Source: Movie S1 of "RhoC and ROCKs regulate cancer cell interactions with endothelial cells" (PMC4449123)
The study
The authors use siRNA to deplete the small GTPase RhoC, or the kinases ROCK1 and ROCK2, in PC3 human prostate cancer cells, and test how the cancer cells interact with vascular endothelial cells in culture and in mouse lung vessels.

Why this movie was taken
It is the time-lapse comparison of control and RhoC-depleted cells. PC3 cells were labelled with the dye CFSE (green; it marks the cancer cells and is not an activity sensor) and added to a confluent monolayer of human umbilical vein endothelial cells (HUVECs), which were not given CFSE. Green is overlaid on transmitted-light (phase) images. Three panels, left to right: control siRNA, RhoC-1 siRNA, RhoC-2 siRNA (two different siRNAs against RhoC). Scale bar 50 µm. The caption says one frame every 5 min for 300 min, but the printed clock runs from 0 to 575 min, so the true interval and length are unsure; use the printed clock.

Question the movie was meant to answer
Does depleting RhoC in PC3 cells change their shape, position or behaviour on the endothelial monolayer over time, and if so, how and when?

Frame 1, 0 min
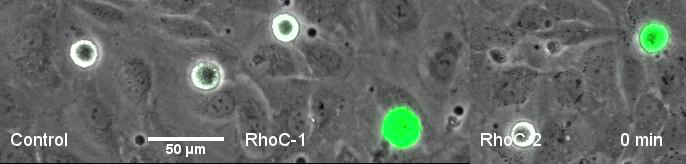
The cancer cells are at the start of an encounter that models extravasation: a circulating tumour cell settles on the vessel lining, adheres, and either stays on top or opens endothelial junctions and spreads into the layer (intercalation). In other work, integrins and CD44 help tumour cells attach, then actin-driven protrusions spread the cell while actomyosin contraction rounds it and retracts its edges. RhoC, when GTP-bound, acts through effectors that include ROCK1/2 and formins, so its loss could weaken contraction or alter protrusion. These predict different outcomes, and the movie tests which one dominates.

At 0 min the HUVECs form a flat, continuous sheet, with oval nuclei and thin cell borders visible and no obvious gaps. Each condition has two round cells with no clear protrusions; the bright phase halo around most of them shows that they stand tall above the sheet, so they have not yet spread or intercalated. Whether they are firmly attached cannot be judged from one frame. RhoC-depleted and control cells share this rounded state, so no RhoC-dependent difference in shape is evident yet, although one RhoC-1 cell is larger. CFSE differs greatly between cells, probably reflecting dye load and cell size; the weakly labelled round cells are probably PC3 cells too, but less securely identified.

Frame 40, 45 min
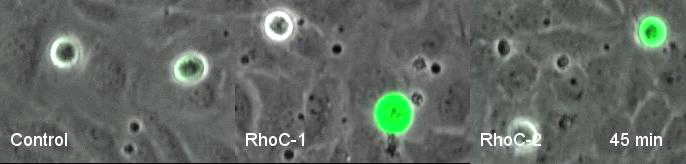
The cancer cells are still in the early settling phase, before any sustained spreading, and depleting RhoC has not visibly hastened or blocked that step by 45 min. All six tracked cells remain round with bright phase rims, so they still stand proud of the endothelium. The control cells keep roughly the same position beside neighbouring HUVEC nuclei as the whole field shifts, so they are not migrating; this fits early attachment, though cells resting under gravity would look similar.

The large RhoC-1 cell briefly pushes out a blunt bulge at about 5 min and looks slightly angular at 20–30 min, but it is round again by 45 min. Its cortex is therefore active without stabilising a protrusion, probably because firm adhesions have not yet formed beneath it. Rounding itself does not prove that contractility is intact, since a weakly attached cell also stays round. The HUVEC sheet shows no clear gap under or beside the cells, so intercalation has not visibly begun.

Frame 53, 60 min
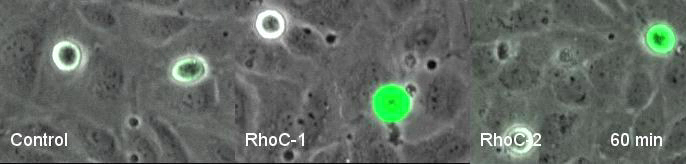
The first sustained departure from roundness comes in a control PC3 cell, not a RhoC-depleted one. The more strongly labelled control cell, already slightly oval at 45 min, stays oval and is clearly longer along one axis by 60 min, so it is no longer simply resting as a sphere. It probably is gaining uneven adhesion to the HUVECs beneath it, with actin reshaping its cortex, although tilting or uneven cortical contraction could look similar. Its bright rim persists and no flat lamella appears, so it has polarised slightly without spreading.

The other control cell and all four RhoC-depleted cells remain round and tall. The small RhoC-1 cell edges steadily away from the neighbouring HUVEC nucleus by a fraction of its diameter; it could be crawling, slipping on weak attachments or being carried by the endothelium. One oval control cell cannot establish a RhoC effect, and the HUVEC sheet still shows no clear opening.

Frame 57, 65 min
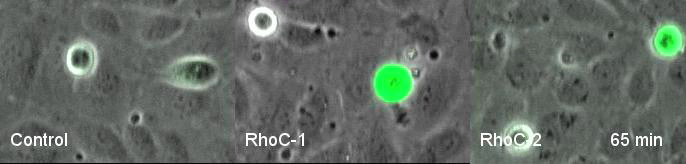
The oval control cell has now begun to spread. By 65 min it is a teardrop, with its bulk at one end and a tapered extension toward the other control cell. Its bright rim has thinned as it lengthened, so the cell has probably flattened, which makes tilting a weaker explanation for its earlier oval shape. Probably new adhesions to the HUVECs let actin push the cell outward and resist the cortical tension that kept it round, but whether the taper is a leading protrusion or a trailing tail is unclear. HUVEC patterns and cancer cells in all three conditions jump together between 60 and 65 min, so unrecorded time probably passed and the speed of spreading cannot be read here.

The second control cell stays tall but lies about half a diameter closer to the neighbouring HUVEC nucleus. The large RhoC-1 cell also shifts about half a diameter relative to nearby endothelial landmarks, with debris beside it, so it may be carried rather than crawling. All four RhoC-depleted cells remain round. A delay in spreading is possible, but one control cell is thin evidence. No endothelial gap is visible, so intercalation is not shown.

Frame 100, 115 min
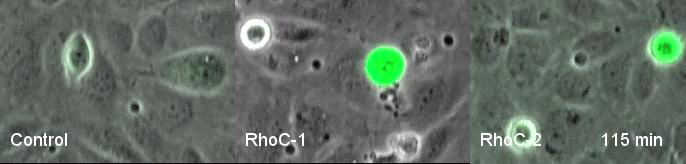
The control PC3 cells are now going from attachment into spreading, and the second has joined the first. The teardrop cell broadens and loses most of its bright rim by about 95 min, then changes less; its dimmer CFSE fits the same dye in a thinner cell. Its broad end has widened and advanced while the taper stays toward its neighbour, suggesting that the taper is more a tail than a leading front. Actin-driven protrusion anchored by new adhesions probably overcomes cortical tension. The second control cell becomes pointed near 95 min and spindle-shaped by 115 min, though its bright edges show that it is still tall.

All four RhoC-depleted cells stay round, strengthening the case for delayed spreading with both siRNAs, but with few cells. Near the large RhoC-1 cell, an unlabelled cell turns granular around 105 min and a bright, irregular one appears by 115 min, perhaps a HUVEC retracting, dividing or dying. The flattened control cell may be intercalating, but no endothelial gap proves it.

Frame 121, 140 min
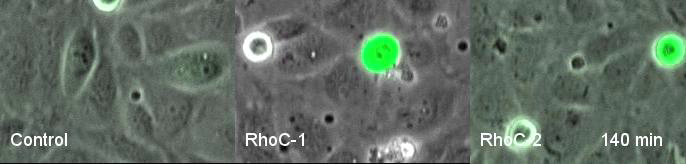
The second control PC3 cell now completes the step the first one took, passing from a tall spindle to a flattened, spread cell. It is still a raised spindle at 120 min; by 125 min it is about half as long again, its thick bright rim has thinned to fine edges, and its interior is visible at nearly the level of the HUVECs. It then holds this lens shape. HUVEC patterns in all three conditions also change unusually between 120 and 125 min, so unrecorded time probably separates these images: the flattening happened, but it need not have been abrupt. Protrusion anchored by adhesions probably overcame cortical tension. The cell may be wedging between HUVECs, but spreading on top remains possible. The first control cell stays flat, and a round cell, probably newly settling, enters the control field near 135 min.

All four RhoC-depleted cells stay tall. The large RhoC-1 cell turns slightly angular and shifts, with an irregular fringe at its edge that could be small protrusions or adherent debris. Nearby, the bright unlabelled cell remains granular, making death more likely than division.

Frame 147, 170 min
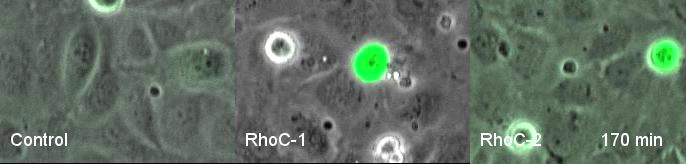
The control PC3 cells have stayed spread, and the first is now remodelling its shape. Its long taper toward the other control cell persists to about 155 min, then shortens by 165 min, leaving a blunter, broad cell. That probably reflects release of rear adhesions and actomyosin retraction, supporting the tail reading, although lamella widening could also absorb the taper. The second control cell holds its lens shape, so its flattening was not a passing fluctuation. Neither shows a clear endothelial opening, so intercalation remains unproven.

All four RhoC-depleted cells stay tall. The small RhoC-1 cell moves about 15 µm, most of its own diameter, toward a neighbouring HUVEC nucleus, mostly after 155 min, while remaining round. It can therefore change position without spreading, but crawling and endothelial carriage cannot be separated: a slender dark HUVEC beside it loses its distinct outline at the same time. The irregular unlabelled cell compacts into bright lobes, which favours blebbing death.

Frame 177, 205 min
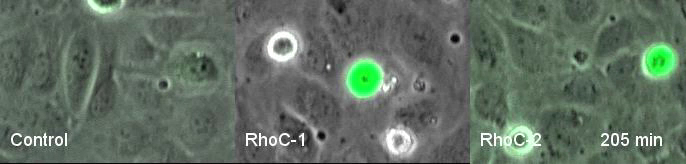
The control PC3 cells keep reshaping within or on the endothelial layer, while the RhoC-depleted cells still make no lasting spread. The second control cell stays flat, and its lens draws out into a longer, narrower tip beside a neighbouring HUVEC, probably by following an endothelial border. The first control cell's main body becomes more compact and oval. Faint lines again run from it toward the other control cell from about 180 min, so the shortening at 165 min may not have been a final tail retraction, though these could be HUVEC borders.

The large RhoC-1 cell moves nearly half its diameter but stays round. Nearby HUVEC features shift in a similar direction, favouring carriage over crawling. Bright particles travel with it and change position around its edge, so the earlier fringe was probably adherent debris. The other RhoC-depleted cells remain tall. The lobed unlabelled cell becomes rounder by 185 min, making its fate less certain than the earlier blebbing-death reading implied.

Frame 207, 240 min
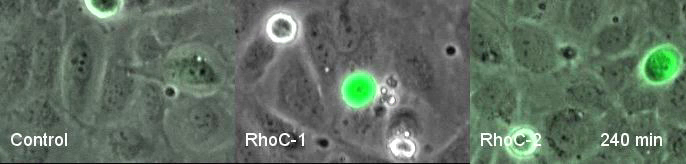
A RhoC-depleted PC3 cell now makes its first clear departure from a sphere. The strongly labelled RhoC-2 cell stays round through 230 min, then by 240 min is larger and oval, with dimmer, uneven CFSE that reveals internal texture. Its dye is probably spread through a thinner cell, as in the control cells when they flattened. If it lasts, RhoC loss delays spreading in this cell rather than abolishing it; its bright rim shows that it is still partly raised.

The second control cell broadens from a narrow lens to an oval and loses its sharp lower tip, so it keeps remodelling after flattening. The first stays spread with a wide, thin margin. The late-arriving control cell remains round, so control cells also differ in timing.

Both RhoC-1 cells stay tall, although HUVEC borders near them rearrange. The unlabelled lobed cell changes shape, sprouts small blebs and moves away beside a dark, domed area; division and death both remain possible.

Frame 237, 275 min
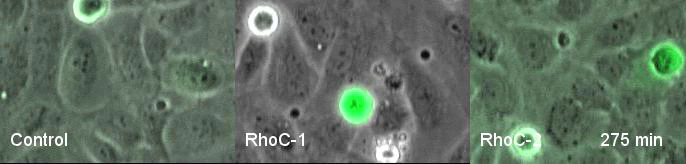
The strongly labelled RhoC-2 PC3 cell now has a faint, flat CFSE-positive area beside it, so it may be starting to spread from one side. The area is visible from about 245 min and widens from roughly 300 to 400 µm² by 270 min. The raised body becomes rounder and slightly more compact again over the same time, though its CFSE stays dim and uneven. A low protrusion fed from the body would explain both, but a HUVEC that acquired dye, or a second labelled cell, could look the same. The other RhoC-depleted cells stay tall.

The control PC3 cells are settling further into the plane of the endothelium. The second control cell broadens from a narrow oval to a pear shape, its outline now almost as faint as neighbouring HUVEC borders. The first loses the taper toward it soon after 240 min and its wide margin narrows, leaving a compact, flat oval, so protrusions are probably retracting without the cell rounding up. Intercalation is increasingly plausible, though spreading on top is not excluded.

The large RhoC-1 cell separates from the particles and shifts about half a diameter toward the unlabelled blebbing cell, possibly by weak crawling or endothelial traction. Beside it, the dark domed area flattens like a spreading HUVEC, which could be a daughter cell or a neighbour covering a dying one.

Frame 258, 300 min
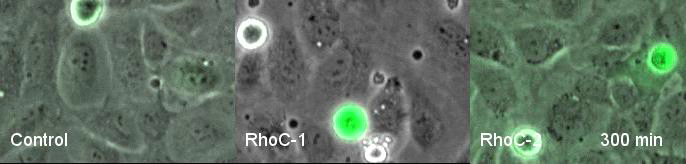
The strongly labelled RhoC-2 cell becomes compact above while the flat CFSE-positive area beside it grows. Its raised body narrows from about 25 to 23 µm and brightens gradually from 270 to 300 min; the flat area meanwhile expands from about 400 to 550 µm² and keeps contact with it. Thickening of the body, through cortical tension, would account for the brighter CFSE, so RhoC loss appears to leave enough contractility for rounding, perhaps through RhoA. This is not clearly a reversal of spreading: if the flat area is the cell's own lamella, the cell is partly spread and partly domed. A dye-bearing neighbour remains possible.

The flattened control cells stay low and change little, so their spreading is durable, but intercalation remains unproven.

The large RhoC-1 cell moves about half a diameter to the edge of the unlabelled blebbing cell without spreading. The small RhoC-1 cell also shifts while nearby HUVEC borders fade and rearrange, so endothelial carriage probably contributes. Persistent blebs on the unlabelled cell favour death over division.

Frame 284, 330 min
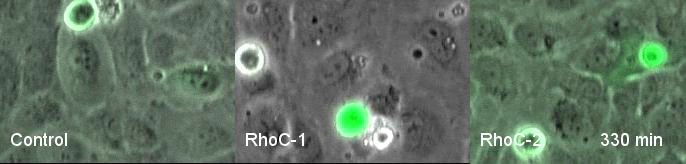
The control PC3 cells keep remodelling while low, and the RhoC-depleted cells keep raised bodies even as the endothelium shifts around them. The strongly labelled control cell loses its wide margin by about 315 min and narrows to a pointed lens without regaining a tall halo, so edges probably retract while adhesion persists. The other flat control cell lengthens slightly. The late arrival stays round, with granular material now against it.

The small RhoC-1 cell moves about 16 µm, nearly its own diameter and mostly by 310 min, onto the edge of a dark HUVEC that shortens beneath it; traction from that HUVEC could explain the motion without crawling. Beside the large RhoC-1 cell, another HUVEC contracts into a dark, compact body, but the cancer cell does not spread into the vacated area.

The raised body of the strongly labelled RhoC-2 cell narrows to about 21 µm as the flat CFSE-positive area beside it widens to roughly 750 µm² and reaches the HUVEC borders. That opposite change fits material passing from a dome into a spreading sheet, though it would also arise if a dye-bearing neighbour expanded independently.

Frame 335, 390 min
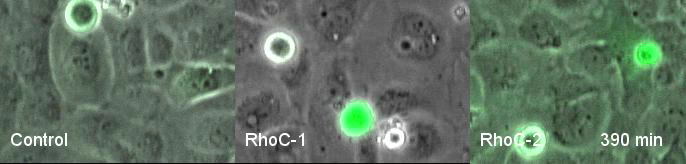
The endothelium keeps rearranging beneath the RhoC-depleted PC3 cells without drawing them into a spread state. The small RhoC-1 cell moves about one diameter, slowly until 355 min and mostly by 380 min, and the dark HUVEC body at its edge travels with it while changing shape. That strengthens the carriage reading, though both could be pulled by a third cell. Near the large RhoC-1 cell, one HUVEC becomes narrower and granular by 370 min, while the one that had compacted at 330 min flattens again, so that contraction was reversible. The blebbing cell separates slightly from the large RhoC-1 cell, which stays round.

The strongly labelled control cell remains low, but bright, pointed edges develop along both its sides from about 350 min. It is probably aligned between HUVEC borders, making intercalation more plausible, although raised cell margins could look similar. The other flat control cell becomes slightly squarer. Both RhoC-2 cells stay round, and faint CFSE persists beside the strongly labelled one, its source unresolved.

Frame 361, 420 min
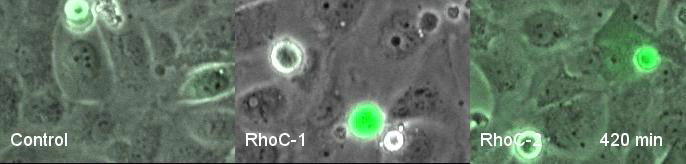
The late-arriving control PC3 cell abruptly changes form while the raised RhoC-depleted bodies hold theirs. It is a sphere about 23 µm across until 400 min and turns irregular at 405 min; by 420 min a compact body rich in CFSE overlaps a fainter rounded outline. The cell may be drawing its contents together, blebbing or dividing, or sliding off another cell that lay beneath it; no lamella has formed. The strongly labelled control cell stays low between two sharper bright borders, and its lens becomes shorter and plumper, so it probably bears on its HUVEC neighbours without rounding up.

Beside the strongly labelled RhoC-2 cell, the flat CFSE-positive area takes on a sharp, angular outline at 420 min, about 700 µm² and still joined to the round body. It could be that cell's own spread part, a second labelled cell, or a HUVEC carrying dye; its cell-like outline slightly favours a separate cell, but its continuous contact and growth since 245 min fit spreading of one PC3 cell. If it is PC3, RhoC loss does not block spreading in every cell.

The small RhoC-1 cell briefly turns angular while its dark HUVEC neighbour changes shape, and the large one shifts back against the blebbing cell. Neither spreads.

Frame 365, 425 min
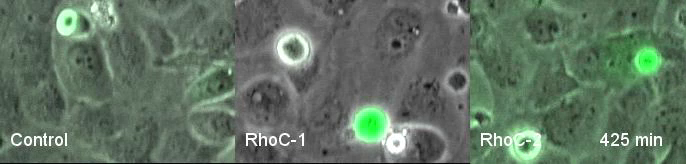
The endothelium rearranges in all three conditions at once, yet the raised bodies of the four tracked RhoC-depleted cells stay round. So many HUVEC borders change in one 5-min step that unrecorded time probably passed here too, and I would not read rates from it.

The late-arriving control cell is now clearly in two parts: a compact, oval body that keeps the CFSE, much smaller than the sphere seen at 400 min, and a darker, thin-edged region beside it, both against the flat control cell. The dark region could be an underlying HUVEC, a thin spread part or a product of division; its lack of detectable CFSE favours a HUVEC, but the thin flat control cell next to it carries little detectable CFSE either. The strongly labelled control cell loses its sharp borders but stays low, suggesting that its margins have flattened.

In RhoC-1, the dark HUVEC beside the small cell gathers into a wedge beneath it, and that cell shifts only slightly, which fits endothelial carriage. A HUVEC beside the blebbing cell gains a bright, curved margin, probably by retracting.

Beside the strongly labelled RhoC-2 cell, the CFSE-positive area loses its angular outline and looks more like neighbouring HUVECs. Dye-bearing endothelium becomes more plausible, but a spread PC3 cell is not excluded.

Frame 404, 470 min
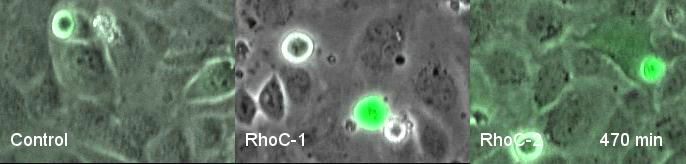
The endothelium contracts and relaxes around the PC3 cells, while the RhoC-depleted cells keep their raised, round bodies. The late-arriving control cell becomes rounder by 440 min and keeps a bright rim to 470 min, but it stays clearly smaller than the 23 µm sphere it was at 400 min, so its contraction near 405–425 min lasted even though no stable spreading followed. The dark region beside it persists and carries no detectable CFSE; a HUVEC exposed as the cell drew in is the simplest reading, though a thin part of the PC3 cell cannot be excluded. The strongly labelled, lens-shaped control cell stays low; an unlabelled neighbour, probably a HUVEC, pulls into an angular body around 445–460 min and flattens again by 470 min.

In RhoC-1, a HUVEC beside the small cell narrows from 455 min, and two angular, bright-edged bodies lie there by 470 min, probably through retraction. The small PC3 cell hardly moves and does not spread into the exposed area. The large one moves about a third of its diameter, mostly after 455 min, together with the blebbing cell, which again favours carriage.

The strongly labelled RhoC-2 cell shifts slightly and its raised body stays round. The flat CFSE-positive area beside it is broad and angular again and still touches it, its identity unresolved.

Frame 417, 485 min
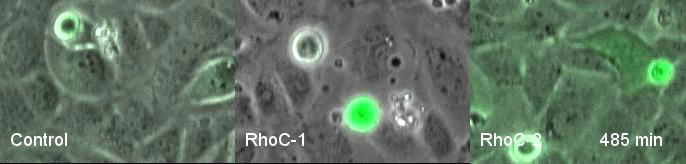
The unlabelled cell beside the large RhoC-1 PC3 cell breaks up, which makes death much more likely than division. It is still one round, bright body with small blebs at 480 min, but by 485 min it is a loose cluster of bright granules, probably apoptotic fragments. It has also separated from the PC3 cell, which shifts slightly the other way and stays round, without spreading into the space between them. HUVEC borders in all three conditions change abruptly in the same step, so I would not read a rate from it.

The angular HUVECs near the small RhoC-1 cell lose their bright edges by 480 min and lie flat again, so their retraction was reversible. The small PC3 cell's rim thins by 485 min, but it stays round; a focus change could explain this.

The flat control cell stays low, and the late arrival stays round. The faint CFSE-positive neighbour in RhoC-2 is flat with sharper, tapered edges, while the strongly labelled cell remains round at its margin.

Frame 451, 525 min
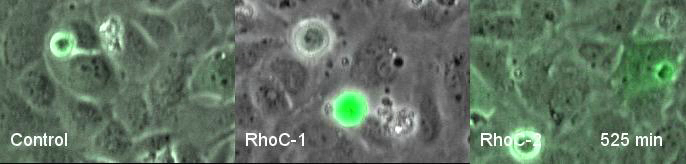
The strongly labelled RhoC-2 cell now loses its tall, rounded body into the flat CFSE-positive area around it. From 490 to 515 min that area draws in its long tapered edge and becomes a compact block around the round body. Between 515 and 525 min the body shrinks, dims and loses much of its halo, leaving a small dark centre amid diffuse CFSE. The other RhoC-2 cell keeps its bright rim, so a focus change across the panel is unlikely. The dome may be sinking into a sheet the cell had already spread, or being covered by a dye-bearing neighbour.

A RhoC-1 cell also begins to leave the sphere. The small, weakly labelled one keeps a rim about 17 µm across until 515 min; by 525 min the rim is fainter and about 22 µm across, so the cell is widening and probably losing height. The large RhoC-1 cell does not spread as the dying cell's fragments loosen beside it.

The strongly labelled, lens-shaped control cell stays low and its bright lower border fades by 525 min, so its raised edge has probably flattened. The late control arrival stays round.

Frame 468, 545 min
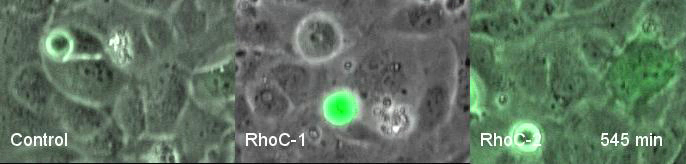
The strongly labelled RhoC-2 cell finishes losing its rounded form. Its small body fades into diffuse CFSE between 530 and 540 min, and by 545 min only one flat, polygonal CFSE-positive area remains, almost level with the HUVECs. That area grows from about 1,200 to 1,600 µm² and covers the place where the body stood. The simplest reading is a PC3 cell that spread into or onto the layer, so RhoC loss delays spreading rather than preventing it. Total CFSE on display falls by about a third as the body vanishes, but it fell about as much when the first control cell spread, so this does not show that the body detached. Detachment of a round cell from a dye-bearing neighbour, or endothelium covering it, is still not excluded. The other RhoC-2 cell stays tall.

The weakly labelled RhoC-1 cell keeps flattening: most of its widening came by 530 min, and its halo goes on fading to 545 min, when it is a broad disc with a visible textured interior. HUVEC detail beside it stays sharp, so defocus is an unlikely cause. Its strongly labelled neighbour shifts about a quarter diameter away from the dead-cell fragments without spreading.

The strongly labelled, lens-shaped control cell stays low, its upper border sharpening as adjacent HUVECs rearrange, while the late arrival stays round.

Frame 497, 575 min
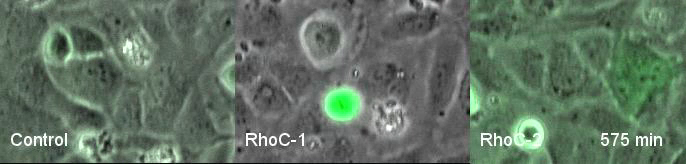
The late-arriving control PC3 cell now begins to flatten against the weakly labelled, spread control cell. Its circular outline becomes oval by about 560–565 min, and by 575 min its rim is thinner, its CFSE dimmer, and its edge merges with that cell's border, probably as adhesion and protrusion overcome cortical tension. The dark, CFSE-poor region beside it persists, bounded like a cell of its own. The granular material moves away, and both earlier control cells stay low.

The weakly labelled RhoC-1 cell goes from circular to egg-shaped from about 565 min, with a faint fringe along one side. Its halo is now thin and faint, so it is much flatter than at the start, though its outline still stands out from the HUVECs. Its strongly labelled neighbour does not change in diameter. In RhoC-2, the flat CFSE-positive area stays flat, and its lobed outline straightens into a diamond bounded by HUVEC borders, whereas the other cell stays round.

Overall, the movie fits RhoC loss delaying stable spreading rather than abolishing it. With few cells and one uncertain identity, it cannot prove intercalation or separate weak adhesion from altered contractility.

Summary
A PC3 cell settling on endothelium must adhere, then spread and flatten against cortical tension, before it can join the layer. All six tracked cells began round and tall. One control cell was oval by 60 min and a teardrop by 65 min. The second became a spindle by 115 min and was flat by 125 min. Both then stayed low while their outlines remodelled. A later-arriving control cell stayed round until about 400 min, drew into a smaller body by 425 min, and began to flatten only near 560 min.

RhoC-depleted cells largely kept tall, round bodies while HUVECs contracted, relaxed and shifted around them. Two changed late. The strongly labelled RhoC-2 cell widened at 240 min; from about 245 min a flat CFSE-positive area grew beside it while the raised body shrank, and by 545 min only the flat area remained. The weakly labelled RhoC-1 cell widened and lost its halo from about 520 min. The other two stayed round. Adhesion, actin and contractility were inferred, not measured.

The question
Partly yes. RhoC depletion was associated with delayed spreading: both initial control cells were flat by 140 min, when all four depleted cells were still tall. Agreement between two siRNAs supports a RhoC effect. It was not an absolute block, since one cell per siRNA had probably flattened, wholly or partly, by 575 min. The late control arrival shows that controls also vary in timing. Depleted cells changed position, and endothelial carriage could explain much of this. With two starting cells per condition, the movie cannot establish effect size, adhesion strength or true intercalation. The paper's ROCK movie shows the same control cells, so it adds no independent control. In uveal melanoma, tumour cells enter at endothelial junctions and flatten into the layer (PMC4266671); the flat cells here look compatible, but without junction labels or a side view they could lie above, between or below HUVECs. All conditions jump together about once per hour on the clock, so unrecorded time is likely: order is reliable, but rates across those steps and total duration are not.

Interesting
1. The RhoC-2 cell kept a raised, round body for about five hours while a flat CFSE-positive area grew beside it. If both are one cell, RhoC loss may let a lamella form but slow the sinking of the cell body. Alternatives are a second PC3 cell or a HUVEC that acquired dye; confidence is moderate at best. Distinct genetically encoded membrane and nuclear markers in each cell type, with z-stacks, would decide; myosin imaging would test the mechanism.

2. The small RhoC-1 cell travelled about 20 µm with a deforming HUVEC at 330–390 min, yet did not spread near retracting HUVECs at 470 min. Endothelial traction may move attached cells, and exposed space may be insufficient for spreading. Confidence is moderate for carriage and low for the second idea. Traction microscopy with labelled HUVEC junctions, and contractility inhibition in HUVECs alone, would test both.

3. Earlier work in PC-3 cells reports that lowering RhoC gives sustained Rac1 activation, and that Rac1 is needed for crossing bone marrow endothelium (PMC3135208). High Rac1 would be expected to favour protrusion, so the slow spreading here is not what that alone predicts. It may reflect weak adhesion or poor coordination of protrusion with contraction; this is speculative. Rac1 and RhoA activity sensors in RhoC-depleted cells on HUVECs, with siRNA-resistant RhoC as rescue, would test it.

